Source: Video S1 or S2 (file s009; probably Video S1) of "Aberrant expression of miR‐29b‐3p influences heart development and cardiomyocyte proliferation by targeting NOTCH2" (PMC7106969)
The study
The authors inject a synthetic microRNA, miR-29b-3p mimic, or a negative-control mimic (miR-NC) into the yolk of zebrafish embryos at the 1-4 cell stage, and examine the heart as the embryos develop. They also study the microRNA in human heart tissue and cultured cardiac cells.

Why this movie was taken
The two videos record cardiac contractions in live embryos. The embryo is from the Tg(cmlc2:EGFP) line, in which heart muscle cells are green; the rest of the body shows faintly in dim light. It is a single panel, taken with a Leica M205 FA camera. Whether this embryo received miR-29b-3p mimic or control mimic is not stated on the file. Age is not given for the videos; related still images are at 72 hours post-fertilisation. No clock or scale bar is visible in the frames supplied, and the frame interval is not given.

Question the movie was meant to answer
What do the shape of the heart, its surroundings and its beating (rate, and change in ventricle width between relaxation and contraction) look like in this embryo?

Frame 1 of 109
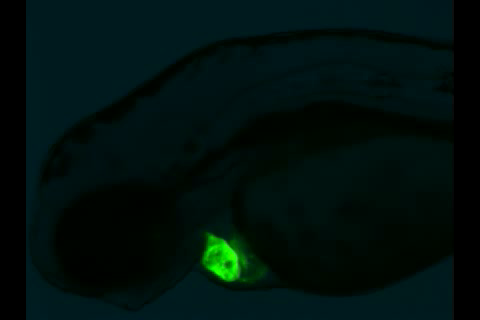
The embryo's two-chambered heart is looped and sits in the pericardial cavity between the head and the yolk. The cmlc2 (myl7) promoter drives EGFP only in cardiomyocytes, so the signal marks the muscle wall, not the blood. The ventricle is the bright, compact chamber nearer the head, tapering dorsally toward what is probably the outflow tract. The dim, outlined chamber against the yolk is the atrium, consistent with a thinner wall, although depth and focus could also dim it. Darker patches within the ventricle may be lumen or gaps between muscle ridges.

In zebrafish generally, blood enters the atrium from the yolk side, crosses the atrioventricular canal and is ejected by the ventricle. A wave of excitation sets this order, contracting the atrium first. The experiment asks whether extra miR-29b-3p, which represses target mRNAs, alters how this pump forms and beats; this embryo's treatment is unknown.

Here the chambers overlap side by side rather than lying in a stretched line, and the ventral pericardial wall runs close beneath them, so I see no gross swelling with fluid. The ventricle may be partly contracted beside a filling atrium, but one still cannot establish phase, rate or width change.

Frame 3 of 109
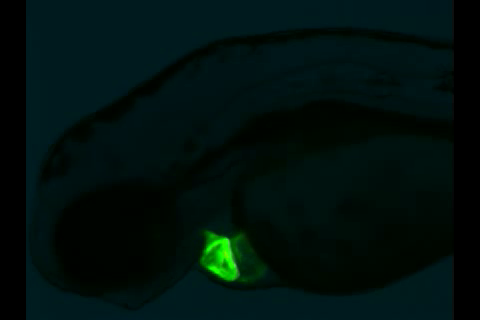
The ventricle is probably contracting while the atrium refills, the alternation that keeps blood moving one way. Between frames 1 and 2 the ventricle's bulging, atrium-facing wall flattens and shifts headward, turning a rounded chamber into a narrower wedge. It then barely changes by frame 3, while the atrium keeps opening into a broad, thin-walled sac that reaches dorsally along the yolk. The whole change in ventricular width is only about a tenth, and the atrium was already partly open in frame 1, so these frames probably show the late part of a contraction rather than its start.

Underneath, cardiomyocyte calcium release would be driving sarcomere shortening, and the retreating ventricular base may help draw blood into the relaxing atrium. The cmlc2:EGFP signal now forms bright bands around a dimmer head-side region; folded or overlapping muscle could cause this, since EGFP reports muscle position, not calcium or force. The dimmer region could instead be lumen reopening in early relaxation, so I cannot call this peak systole, and one partial cycle gives no rate.

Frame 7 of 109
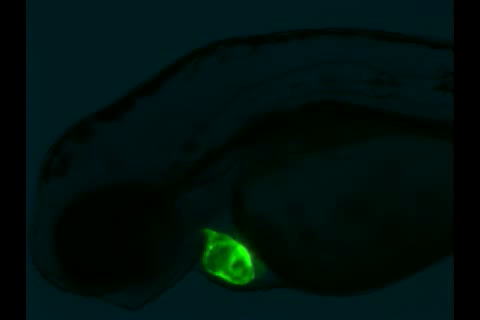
The ventricle is now relaxing and filling while the atrium empties into it, the reverse of the previous phase. By frame 5 the ventricle's flattened atrium-facing wall has rounded out and the atrium has shrunk. By frame 6 the ventricle reaches almost to the yolk and only a sliver of atrium shows. The ventricle's head-to-yolk width has grown by just over a quarter since frame 3, while its dorsal tip stays nearly fixed, so its base does most of the moving.

Underneath, ventricular cardiomyocytes are probably clearing calcium and lengthening as atrial contraction pushes blood across the atrioventricular canal. The dim head-side region widens with filling, which favours blood-filled lumen over folded muscle. A dark, ring-bordered spot near the base is widest at frame 5, while the atrium is still emptying, and smaller at frame 6; it may be the canal seen end-on, or a gap between muscle ridges.

Frame 3 therefore lay near end-systole. Frame 7 repeats the view in frame 6, so it is no evidence that the ventricle pauses when full.

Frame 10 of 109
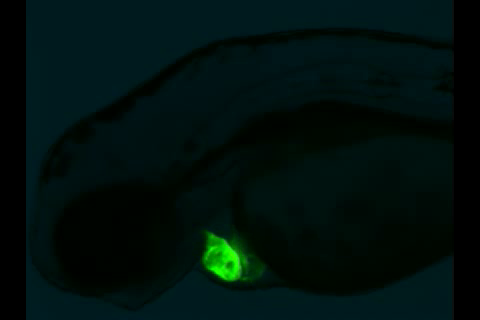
The ventricle contracts again and the atrium refills, so the pump has now passed from one ventricular contraction through filling to the next. The shortening is spread over the interval. The oblique axis, from the dorsal tip to the ventral base, shortens by about a tenth by frame 8 and by about a fifth by frame 10, while head-to-yolk width falls by only about an eighth. The ventricle's yolk-facing wall draws headward, and the atrium reappears beside the yolk and keeps opening as the ventricle shrinks.

This is what near-synchronous excitation of ventricular cardiomyocytes would produce, with calcium release shortening their sarcomeres. The dim head-side region shrinks and brightens, as expected if blood leaves the lumen and EGFP-filled muscle crowds together, not because the cells make more EGFP. The dark spot travels with the base and narrows without vanishing, so canal or muscle gap remains open.

The ventricle is now close to its shape in frame 1, slightly less contracted, so a beat probably lasts at least nine frames. Without a frame interval this gives no beat rate, and sparse sampling could miss the extremes of width.

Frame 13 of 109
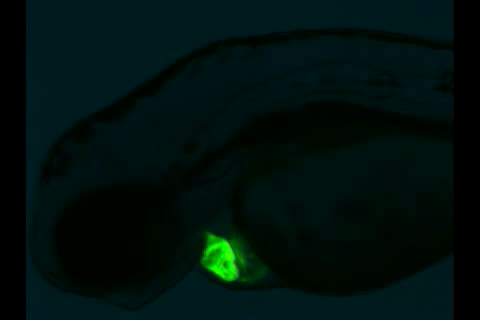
The ventricle carries on the contraction already under way at frame 10, while the atrium keeps filling. By frame 12 the ventricle's rounded yolk-facing wall has flattened and drawn headward, with a notch forming beside the dark spot. The chamber narrows only slightly, and its oblique axis no longer shortens, so this part of the stroke mainly reshapes the base. The atrium opens into a wider, thin-walled sac against the yolk. Frame 13 repeats the view in frame 12. The ventricle is still a little wider than the wedge of frame 3, so ventricular cardiomyocytes are probably near, but not yet at, peak shortening.

Frame 1 falls between frames 10 and 12 in ventricular shape, so it was probably already mid-contraction, and the beat takes roughly ten or eleven frames, uncertain by a frame or two and still without a rate in time.

The dim head-side region changes little here, as expected if most of the early emptying is over and the wall is now folding or rotating at its base.

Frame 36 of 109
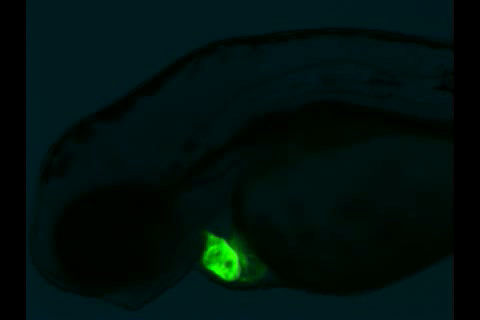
The heart is repeating the same pumping cycle with no lasting change since frame 13. The ventricle is again partway through contraction while the atrium reopens, and the pericardial outline stays snug. The ventricle starts to refill at about frame 17 and again at frame 29, and the contracting shape of frame 24 returns near frame 36, so the beat takes about twelve frames and nearly two beats have passed.

The cycle is asymmetric. The ventricle is a narrow wedge beside a broad atrium at frame 28, yet rounded and full by frame 31 as the atrium shrinks; such quick filling, in about a quarter of the beat, fits an atrial push into relaxing muscle. Narrowing then proceeds more gradually. Head-to-yolk width falls by roughly a quarter from fullest to narrowest.

The dark basal spot is widest during filling, at frames 17 and 29, and closes to a slit near end-systole. That suits an atrioventricular opening, though a gap between muscle ridges would also squeeze shut. EGFP dims as the wall stretches and brightens as it gathers, probably because muscle thickness changes.

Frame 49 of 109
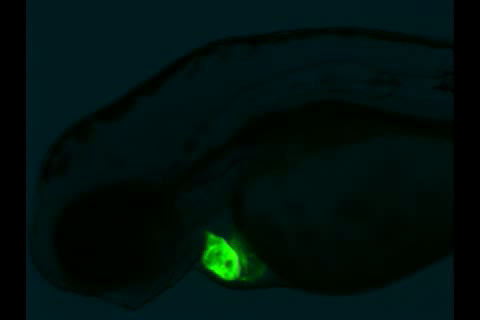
The heart keeps its one-to-one rhythm, completing about one more beat with no lasting change in shape or surroundings. Ventricular outline and atrial opening at frame 49 nearly match frame 36, the atrium slightly further open, which supports a beat of about twelve frames. The pericardial wall stays close beneath the chambers, so there is still no sign of fluid building up.

The cycle clarifies how the ventricle empties. It refills from its narrow, flat-walled state at frame 40 to full by frame 43, leaving only a sliver of atrium. It then loses more than half of its eventual narrowing by frame 47, while the atrium reopens, and changes little in width to frame 49. Going by the matching phase at frames 36 to 40, the late phase flattens the atrium-facing wall and supplies about a third of the narrowing. Probably the ventricular cardiomyocytes first shorten the chamber along its oblique axis, then the base deforms or rotates as contraction finishes. Width measured at mid-contraction would therefore miss part of the stroke, though coarse sampling could exaggerate these steps.

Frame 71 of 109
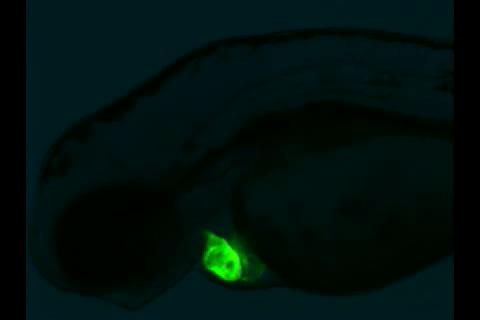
The heart keeps a steady one-to-one rhythm, with about two more beats and no lasting change in chamber shape. Frames 59 and 71 resemble each other, as do 49 and 61, so the beat still takes about twelve frames. Frame 71 sits slightly earlier in ventricular contraction than frame 49, as that period predicts. The pericardial wall stays close, so there is still no sign of effusion.

The atrium keeps opening dorsally between frames 63 and 65 while the ventricle holds its narrow wedge. Retreat of the ventricular base therefore cannot explain all atrial filling, as I had stressed; venous inflow into relaxing atrial muscle probably supplies the last part. By frame 66 the ventricle is nearly full and the atrium much reduced, so most of the transfer happens between two successive views. The base still moves a little further toward the yolk by frame 68 as the last of the atrium empties.

The full ventricle has a thin EGFP rim around a dim interior, consistent with stretched muscle around blood. Width again falls by roughly a quarter, suggesting stable contraction, although treatment and rate in time remain unknown.

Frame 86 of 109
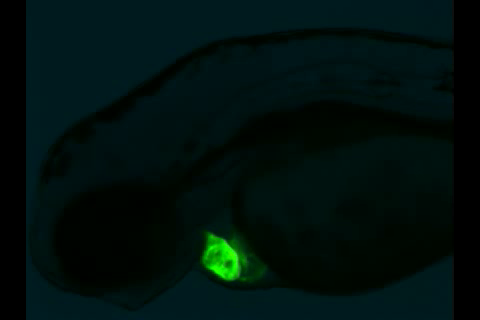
The heart completes slightly more than one beat with no lasting change: the looped chambers recover their shape, the pericardium stays snug, and ventricular width still falls by roughly a quarter. Frame 86 catches the ventricle contracting again, slightly further than at frame 71, while the atrium refills.

The beat keeps its length. Twelve frames after frame 71, at frame 83, the ventricle is still a little fuller, and the matching shape comes at frame 84; since the movie often shows one view for two frames, this is within sampling error of the earlier beats and gives no evidence of a change in pacemaker timing.

Most filling happens between frames 77 and 81, with the atrium still shrinking as the ventricle's base reaches the yolk. The dark basal spot is widest at frame 79, then shrinks as the ventricle reaches its fullest. A gap merely stretched by filling should stay wide, so this favours an atrioventricular opening that narrows as inflow ends. It does not vanish while the ventricle contracts from frame 82 to 86, however, and rotation of the base could also change its apparent size.

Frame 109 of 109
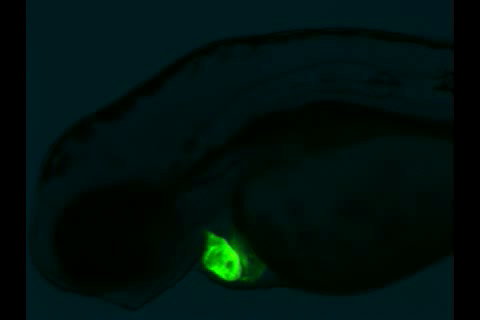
The heart ends the movie still beating steadily, completing nearly two more cycles without visible missed beats or lasting change. The ventricle begins refilling at frame 91 and again by frame 103, and frame 109 falls between frames 97 and 98 in shape, so the beat is still about twelve frames.

The ventricle flattens into its wedge by frame 100 and stays nearly as narrow at 101 while the atrium opens dorsally, then is nearly full by 103. Emptying again has two steps. From frame 93 to 98 the oblique axis shortens by about a fifth as cardiomyocytes shorten, giving rather more than half of the loss in width; the base then flattens from 99 to 101 and gives the rest. Frames 105 to 109 repeat the first step. Width falls by about a quarter overall.

The dark basal spot is widest at frame 91, as filling begins, small by frame 93 when the ventricle is full, and a slit at 100. Opening with inflow fits an atrioventricular canal, whose leaflets in other zebrafish open during atrial contraction and close during atrial filling (PMC8794269). The spot stays visible through much of contraction, so a muscle gap or basal rotation remains possible, although leaflets without EGFP would leave even a closed canal dark.

The looped chambers and snug pericardium show no overt defect here, but that cannot by itself identify the treatment.

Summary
The embryo's looped heart works as two muscular chambers in series: the thin-walled atrium loads the ventricle, which ejects toward the head. The cmlc2:EGFP signal marks cardiomyocytes, so its movement reports the muscle wall; calcium, force and blood flow are inferred.

Frame 1 catches the ventricle mid-contraction. It is a narrow wedge beside an open atrium by frame 3, then full by frame 6 with the atrium nearly emptied. Nine fillings begin near frames 5, 17, 29, 42, 54, 66, 79, 91 and 103, always 12 or 13 frames apart, so the heart completed almost nine beats at about 12.3 frames each. The rhythm is regular within the sampling, with no missed beats or lasting change.

The movie often shows one view for two frames, so each beat has only about seven distinct views, and apparent pauses mean little. The views fall at slightly different phases in the nine beats, and together they give the shape of the cycle. Filling takes about a quarter of the beat. The ventricle then shortens along its oblique axis by about a fifth, and only later flattens at its base.

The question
The movie answers partly. Heart shape and surroundings are fairly clear: the chambers overlap in a loop, and the pericardial wall stays close beneath them with no obvious effusion (frames 1, 7, 36, 71, 109). From full, the ventricle is about an eighth narrower at mid-contraction (frame 7 to frames 1 and 36) and about a quarter narrower at its narrowest (frames 64–65, 101–102). This is one projected width, not ejection fraction.

Rhythm is one-to-one and sustained, but rate is unknown without a frame interval. If playback were real-time at 25–30 frames per second, it would be about 120–145 beats per minute. Another study measured 171 ± 6 at 72 hours (PMC13262856), but temperature and the unknown playback speed prevent comparison.

The paper's other movie, also unlabelled, shows a strikingly different embryo: the heart is a stretched, nearly straight tube crossing a swollen, fluid-filled pericardial cavity, yet it beats regularly with both chambers. Beside it, this embryo looks undamaged. If the swollen one received miR-29b-3p mimic, as seems probable, this is the control; with one embryo each and no labels, that remains an inference.

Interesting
1. The chambers trade space: the ventricular base advances toward the yolk as the atrium empties, while the dorsal tip moves little. The heart may pump at nearly constant total volume, so pericardial swelling could disturb filling, perhaps as in the other embryo. Reciprocal motion is clear; constant volume is a guess. Fast light-sheet imaging could measure both chamber volumes and the cavity.

2. The atrium keeps opening dorsally while the ventricle holds or nearly holds its wedge (frames 63–65, 100–101). Venous inflow may therefore complete filling after pull from the base ends. I am moderately sure of the movement, which recurs over several beats, and less of the cause. High-speed imaging of labelled blood cells with a cardiomyocyte calcium reporter would test it.

3. A dark spot near the ventricular base is widest as the ventricle fills (frames 5, 17, 29, 79, 91), shrinks once it is full and is a slit near end-systole. Opening with inflow favours the atrioventricular canal, whose leaflets open during atrial contraction in other zebrafish (PMC8794269). It stays visible through much of contraction, so a gap between muscle ridges is not excluded. An endocardial reporter crossed into this line, imaged in three dimensions, would show whether valve tissue lines it.

